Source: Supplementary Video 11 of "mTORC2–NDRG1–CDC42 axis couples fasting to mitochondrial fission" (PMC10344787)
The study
The authors ask how fasting and lipid supply affect mitochondrial shape and division, using mouse liver and cultured cells, and test the roles of the kinase complex mTORC2 and of NDRG1, a protein phosphorylated downstream of it.

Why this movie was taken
It is one of a set of live recordings of NDRG1 and mitochondria under different conditions. Here NIH3T3 mouse fibroblasts were treated with siRNA against Dnm1l, the gene for the mitochondrial division protein DRP1 (label siDnm1l), and express wild-type NDRG1 tagged with mCherry (red). MitoTracker Green marks mitochondria (green). Cells were kept in serum-free medium for 30 min with the dye, then imaged as single confocal planes with a 63x objective. One panel, both colours overlaid; a thin box marks a region in the first frame. The methods give about 27 s per frame for two-colour imaging over 10 min; the file has 20 frames. No clock or scale bar is visible in the frames seen.

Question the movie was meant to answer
In cells depleted of DRP1, how do NDRG1 and mitochondria behave relative to each other over time, and does the form of the mitochondria change or stay the same?

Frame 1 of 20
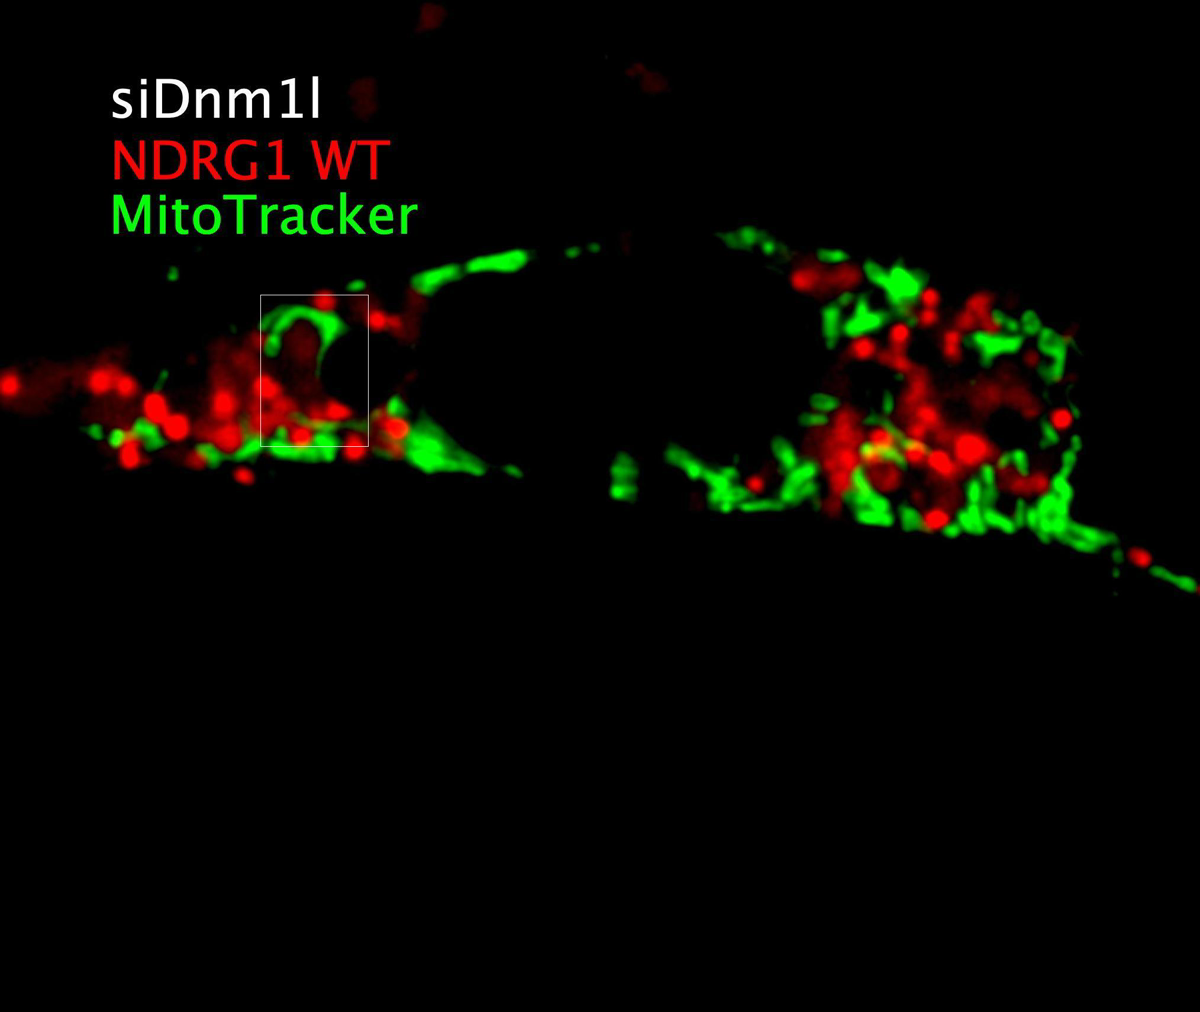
This NIH3T3 fibroblast is set up to show what NDRG1 does around mitochondria when the main division machinery is depleted. Mitochondria normally balance fusion against fission. DRP1, a cytosolic GTPase, is recruited to the outer membrane, often where ER tubules have already narrowed the organelle, and assembles into a ring that constricts it. In other work NDRG1 is phosphorylated by SGK1 downstream of mTORC2 and sits on recycling and late endosomal membranes (PMC1952073). The test is whether NDRG1 compartments still meet mitochondria without DRP1, and whether those contacts end in division.

The cell is spindle-shaped, with a large unlabelled oval, most likely the nucleus, squeezing mitochondria into thin files along its flanks and leaving most organelles in the cytoplasm at either end. NDRG1-mCherry sits in bright, rounded bodies plus a dimmer haze. These are probably endosomes; in prostate cancer cells NDRG1 fractions carried RAB4, RAB11 and RAB7 but not LAMP1 (PMC1952073), although mCherry survives in acidic compartments and could add a lysosomal share. Many of these bodies lie against mitochondria, with little true overlap. In the boxed region a long mitochondrion arches over a dim NDRG1-positive area. Other mitochondria look thick, branched or clumped, as expected with low DRP1, but the signal is saturated here, which exaggerates thickness, and short pieces are also present; one confocal plane can cut long tubules into fragments, so length alone cannot confirm the knockdown. One frame cannot show whether contacts persist.

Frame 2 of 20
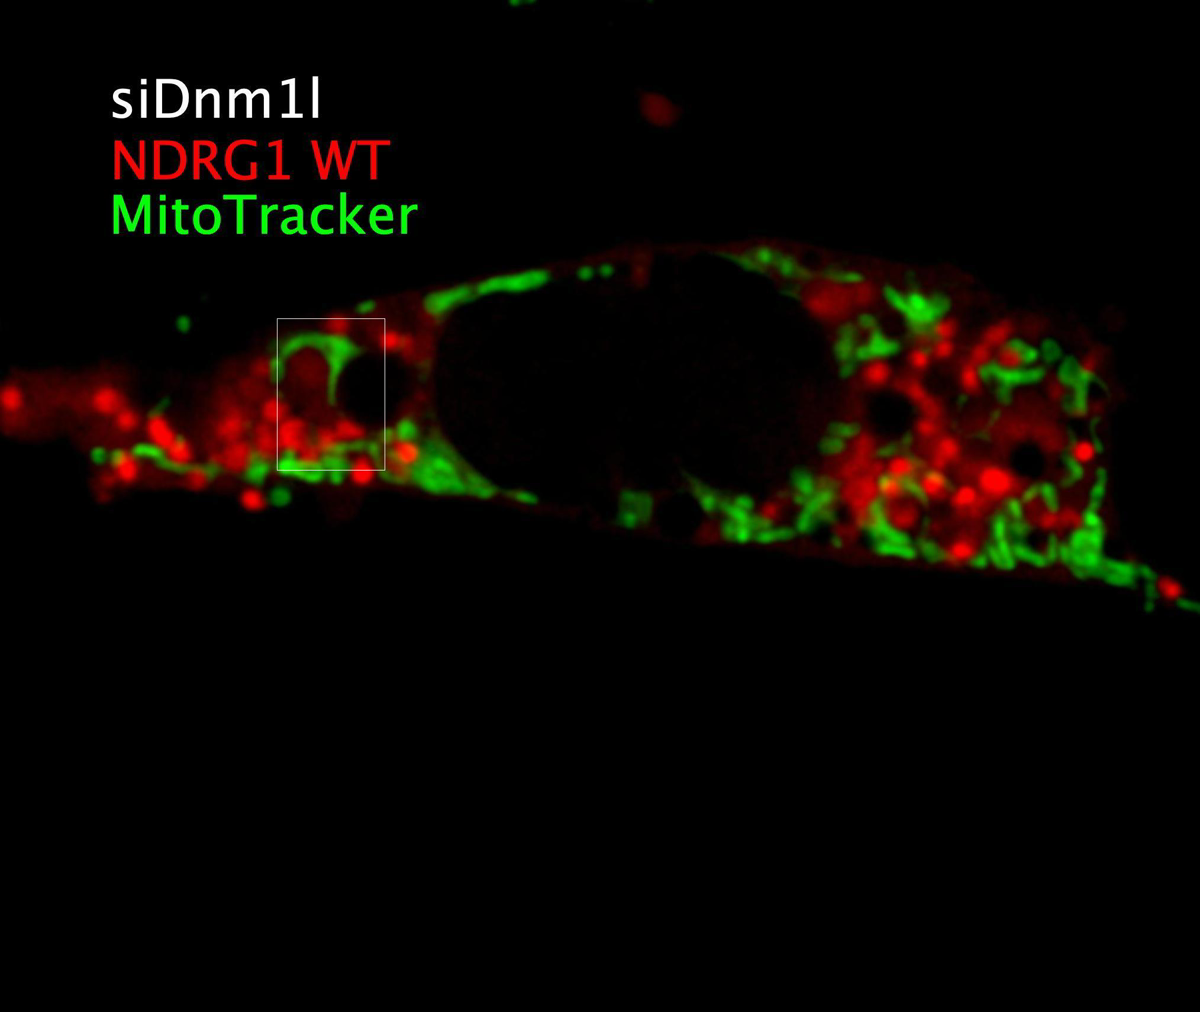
The mitochondria keep their form over this roughly half-minute, and their NDRG1 neighbours stay with them. In the boxed region the arched mitochondrion still curves over the dim NDRG1 body, its inner arm running down between that body and a round unlabelled compartment, with no new gap or narrowing. At the opposite end of the cell, NDRG1 bodies likewise stay beside the same mitochondria. Persistence like this fits slow division at low DRP1, but one interval is too short to show a block.

A faint NDRG1 pool can now be seen filling the cytoplasm to the cell edge, leaving the nucleus and several round compartments dark; these could be vacuoles or lipid droplets. The pool is not newly released from endosomes: the first frame was displayed at harsher contrast, with dim signal cut to black and bright signal saturated, so a cytosolic pool was probably present all along. Some of the clumps now resolve into packed tubules for the same reason, so they are weaker evidence of swelling.

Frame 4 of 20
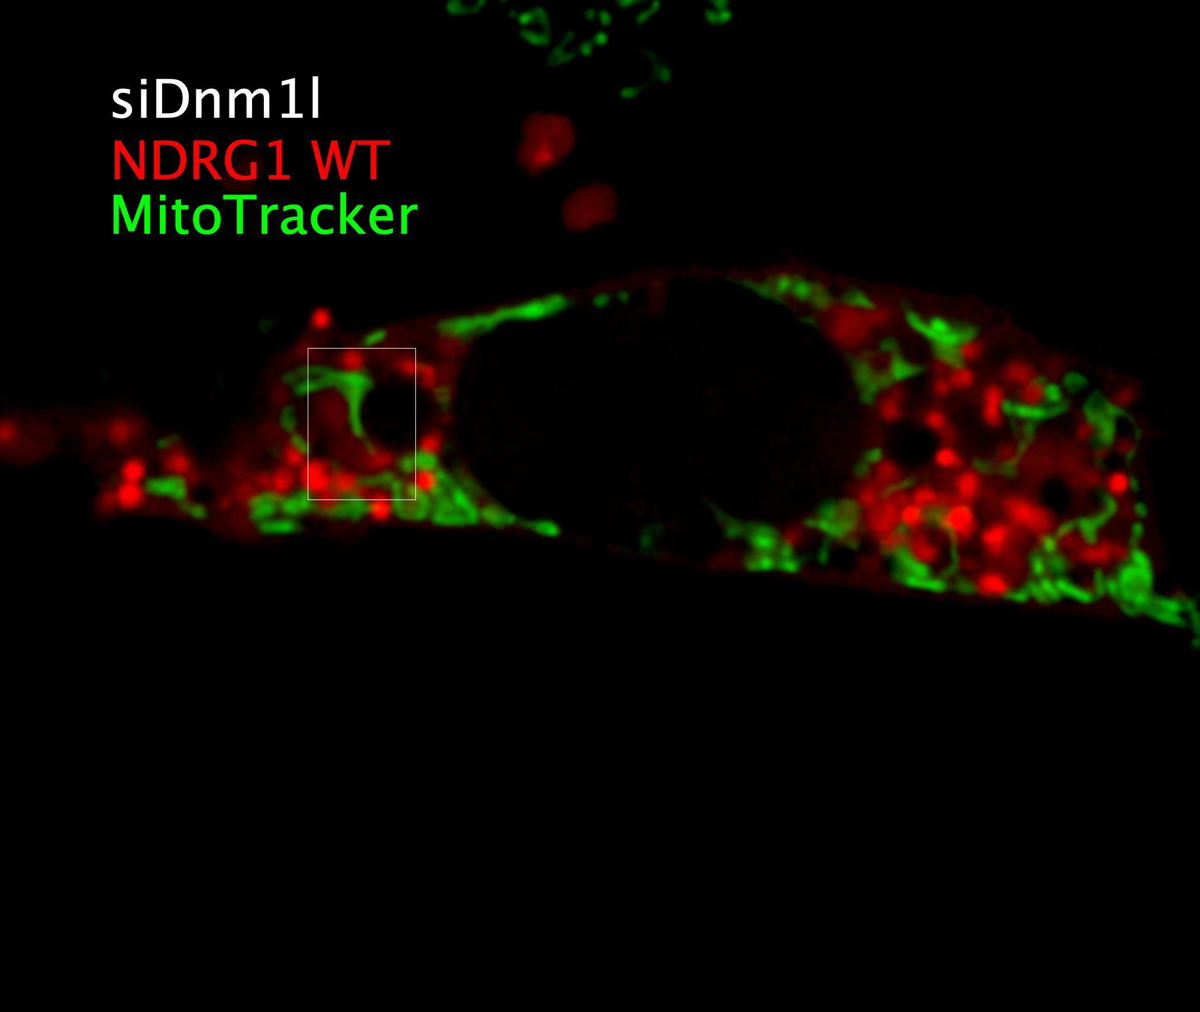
The arched mitochondrion is remodelling beside its NDRG1 neighbours, without clear division of its inner arm. Over roughly a minute this arm extends as a thinner, tapering tubule between the dim NDRG1 body and the round unlabelled compartment, its tip ending close to bright NDRG1 bodies. A motor pulling along microtubules could draw it out, or the membrane could simply be shifting into the plane. The thinning is gradual and the arm stays continuous, so it does not look like a local division constriction.

The outer arm behaves differently: it splays into strands, and separate pieces now lie below it. Residual DRP1 might have cut it, but tilting out of the plane would look the same, so division remains unproven. Other NDRG1 bodies shuffle around the mitochondria, while the dim one stays under the arch. Contact therefore outlasts small movements at low DRP1, though crowding alone could keep them adjacent.

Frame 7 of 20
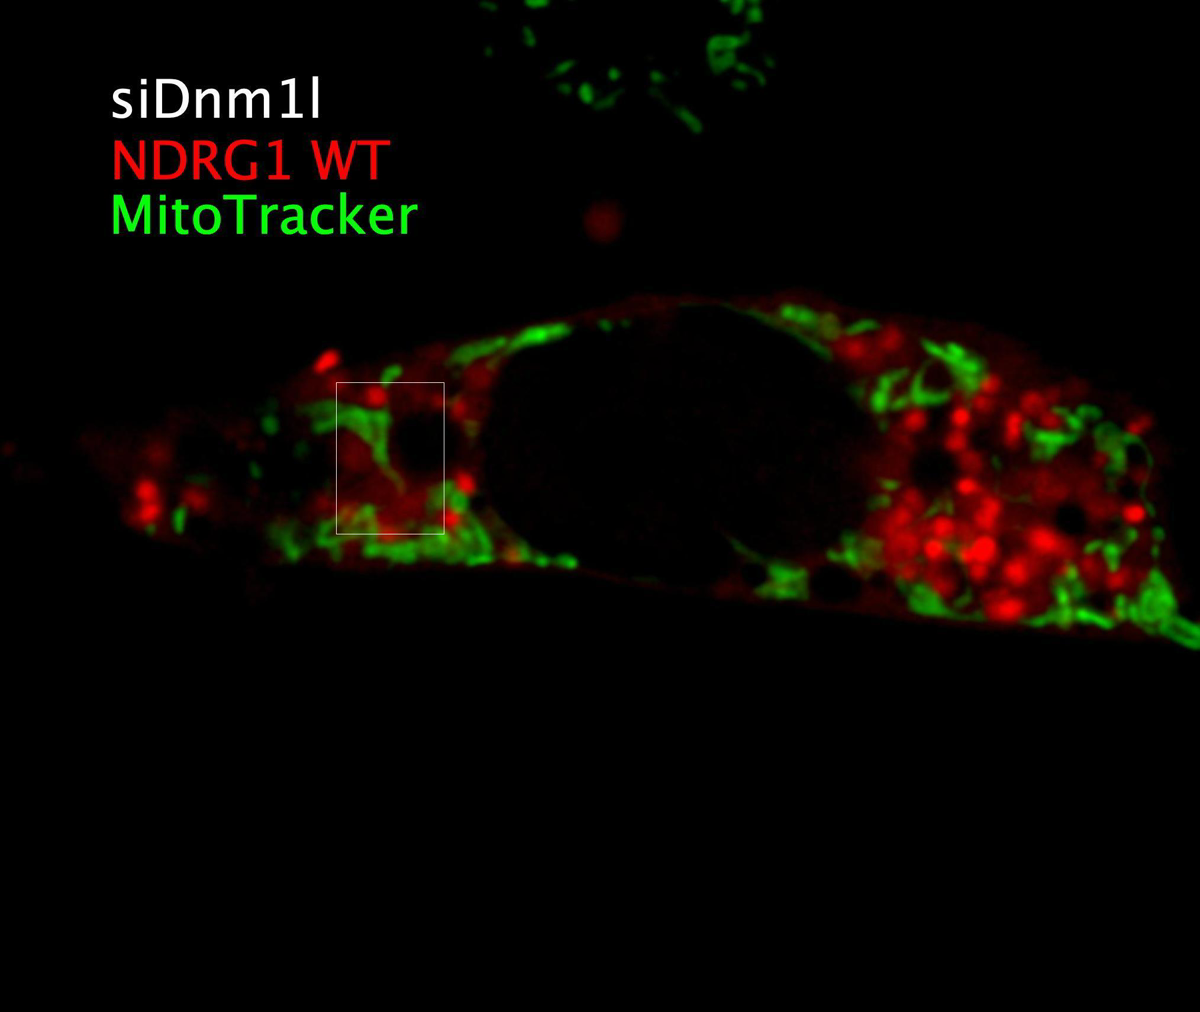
The arched mitochondrion keeps being drawn out without dividing. Over about 80 s its inner arm narrows to a fine tail, yet it stays continuous from the arch to the tip. A motor pulling on the tip, or the crowded compartments on either side, could stretch a tubule this way. In other cells with DRP1 knocked down, pulled mitochondria still extend thin tubules but rarely divide (PMC10998583), so a long-lived neck would be expected here, although thinness alone does not show that division was blocked.

The dim NDRG1 body stays beneath the arch throughout. Several bright bodies near the tip disappear and mitochondrial tubules from below take their place, but the whole narrow end of the cell loses most of its bright NDRG1 signal over the same interval. Those bodies may have moved off or simply left the plane, so how long they stayed in contact is unknown. The small pieces beside the outer arm also scatter and fade, which fits loss of focus or thinning there and weakens the case for residual division. At the opposite end, mitochondria near the nucleus now form loops, by bending or perhaps fusion, beside a still-dense NDRG1 cluster.

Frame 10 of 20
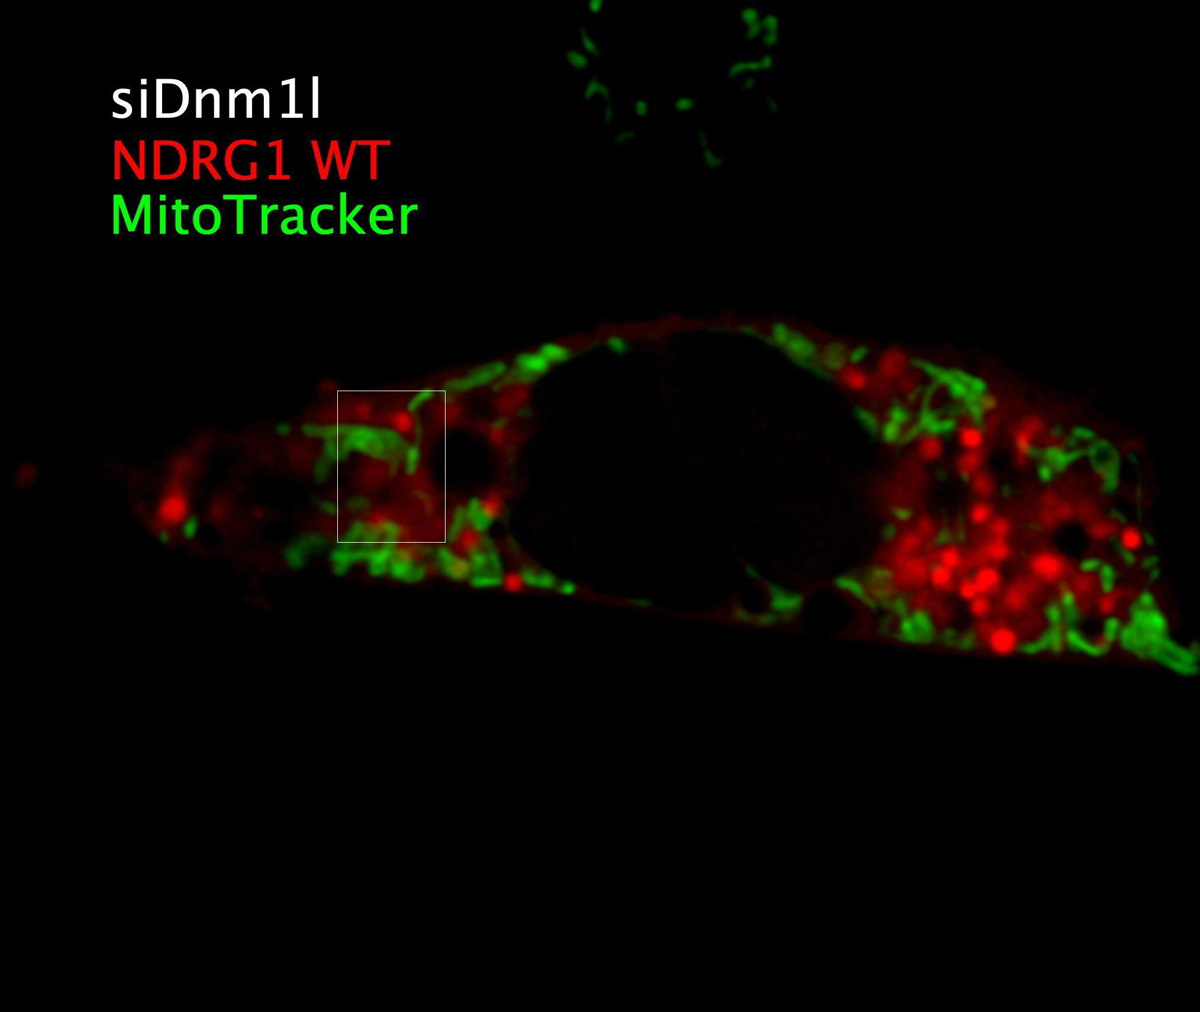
The drawn-out tail separates from the arch: within the first half-minute a gap opens between them, in which the mitochondrial dye falls to background, and it persists for the rest of the interval. Both sides of the gap stay in view, the blunt inner arm above and a curved piece of tail below, which dims and shortens within the NDRG1 haze. A thin tubule pulled from a mitochondrial body and then disconnected has been described as tail-autotomy fission, which is driven by tension and normally helped by DRP1 (PMC10998583); residual DRP1 or tension alone could do it here. The focal plane also drifts, however, and a neck dipping out of it would look the same. No bright NDRG1 body marks the site as the gap opens, so this is weak evidence for NDRG1-linked division.

The rest of the arch remains above the dim NDRG1 body, and a fine thread now links its inner shoulder to a short mitochondrion near the cell edge. Across the nucleus, the looped mitochondria keep a branched network as their strands rearrange. Farther out, another mitochondrion comes to outline a ring and joins its branched neighbour by a thin bridge, by fusion or because a link enters the plane. The dense NDRG1 bodies jostle beside them without visible widespread fragmentation, as expected if DRP1 is limiting.

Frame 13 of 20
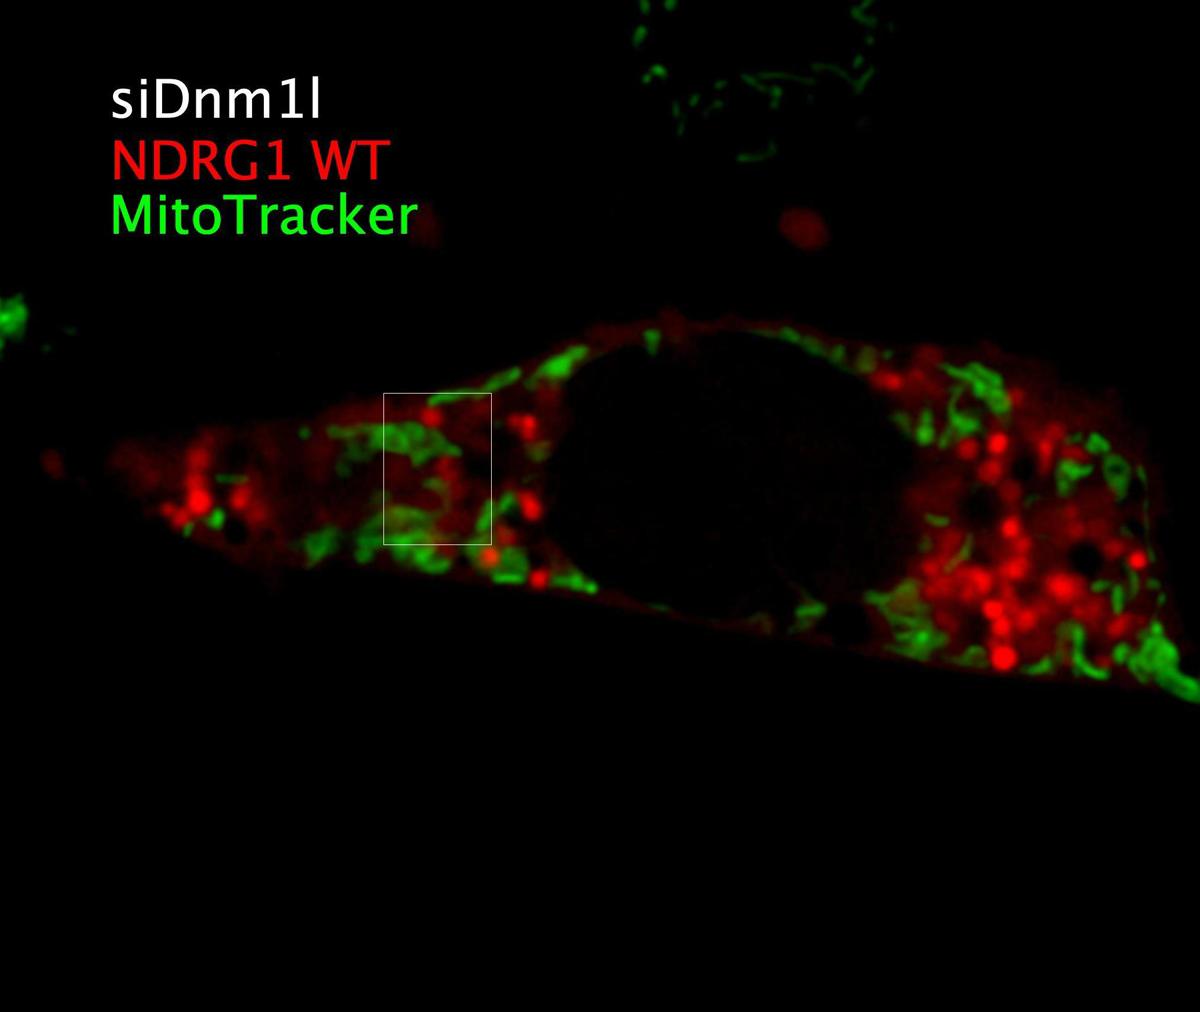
The severed tail below the arch stays in view and does not rejoin it. It brightens and hooks downward until it touches the mitochondrial network along the lower flank, which could be fusion, simple overlap, or more of the same tubule entering the plane. The gap between tail and arch remains as focus shifts and NDRG1 bodies return to the narrow end, which makes a real break somewhat likelier, though a neck too fine or too deep to see cannot be excluded. A dim NDRG1 body now sits beside the gap, but it becomes distinct only after the gap has opened, so it is poor evidence that NDRG1 contact caused the cut.

Beyond the nucleus, the ring-shaped mitochondrion and its branched neighbour stay joined for the first half-minute, then a gap separates them. The two were already separate bodies before their brief bridge appeared. An NDRG1 body cradled by the neighbour was lost from view while they were bridged and returns as they part, so the link more likely lies in another plane than divides. The thick, branched clusters remain at both ends of the cell, and the large looped network near the nucleus keeps its overall form beside NDRG1 bodies, which fits limited division.

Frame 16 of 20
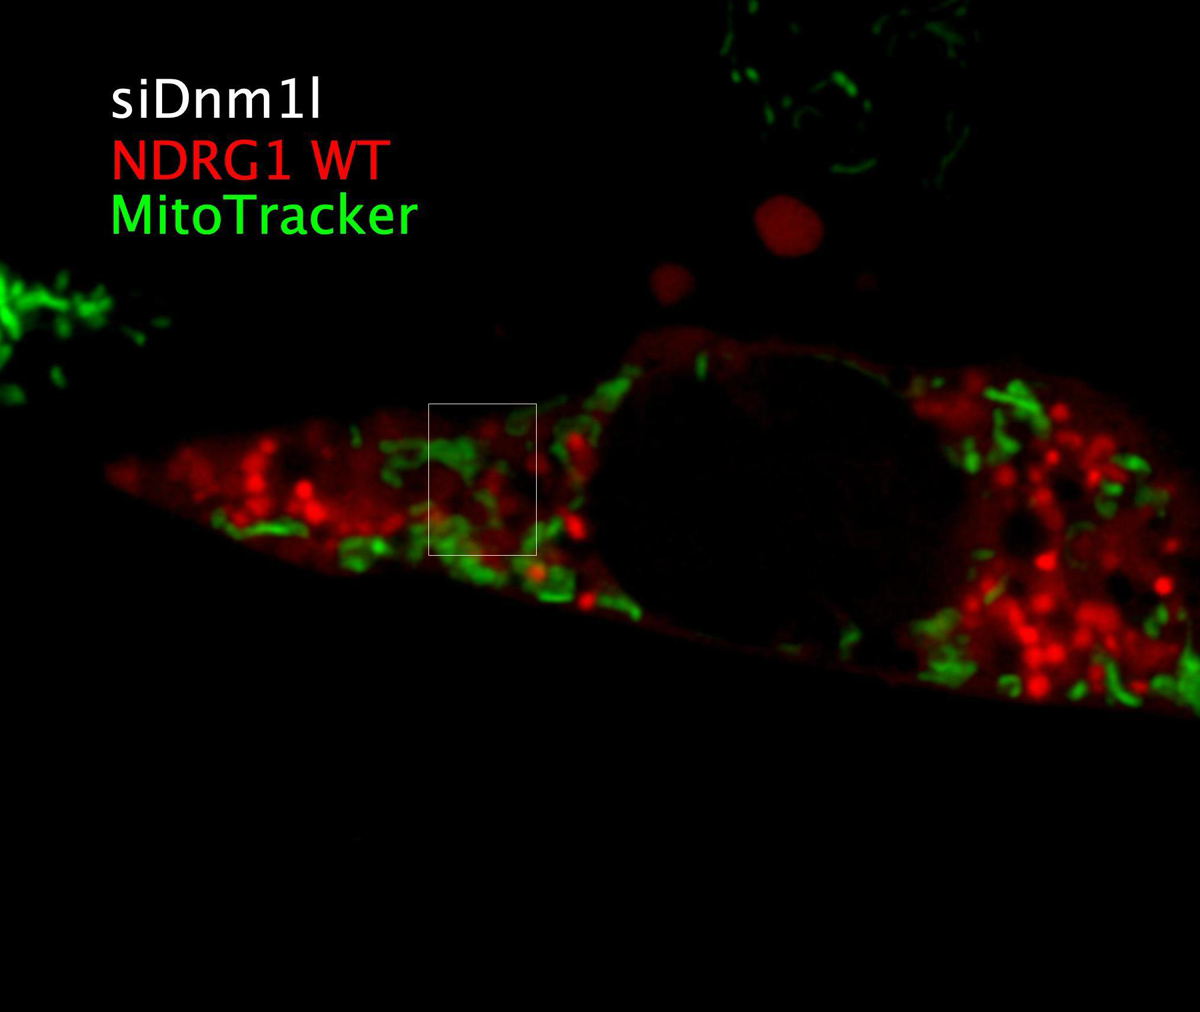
An NDRG1 body stays pressed against a looped mitochondrion beside the lower flank of the nucleus for the whole interval, about 80 s, and that mitochondrion does not divide. Sustained contact without a cut is what low DRP1 would predict, if NDRG1 compartments can meet mitochondria but cannot sever them without the division ring. Crowding could still hold the pair together.

The arched mitochondrion persists as a blunt cluster with hooked strands. Below it, the detached tail remains linked to the lower network for much of the interval and comes close to the arch, then stands apart from the network again by the end. It could be fusing and releasing, or only overlapping neighbours as the plane moves. Near the upper nuclear flank, a straight tubule gives way to faint ring-like profiles, perhaps by curling, or because other mitochondria enter the plane. Beyond the nucleus, a faint C-shaped mitochondrion comes into view, curving around dim NDRG1 signal.

Toward the cell tip, the NDRG1 bodies nearly vanish and return within one frame, together with a long mitochondrion along the edge. That abrupt swap indicates a focus shift, so brief appearances here say little; the gap between arch and tail, however, is present both before and after it.

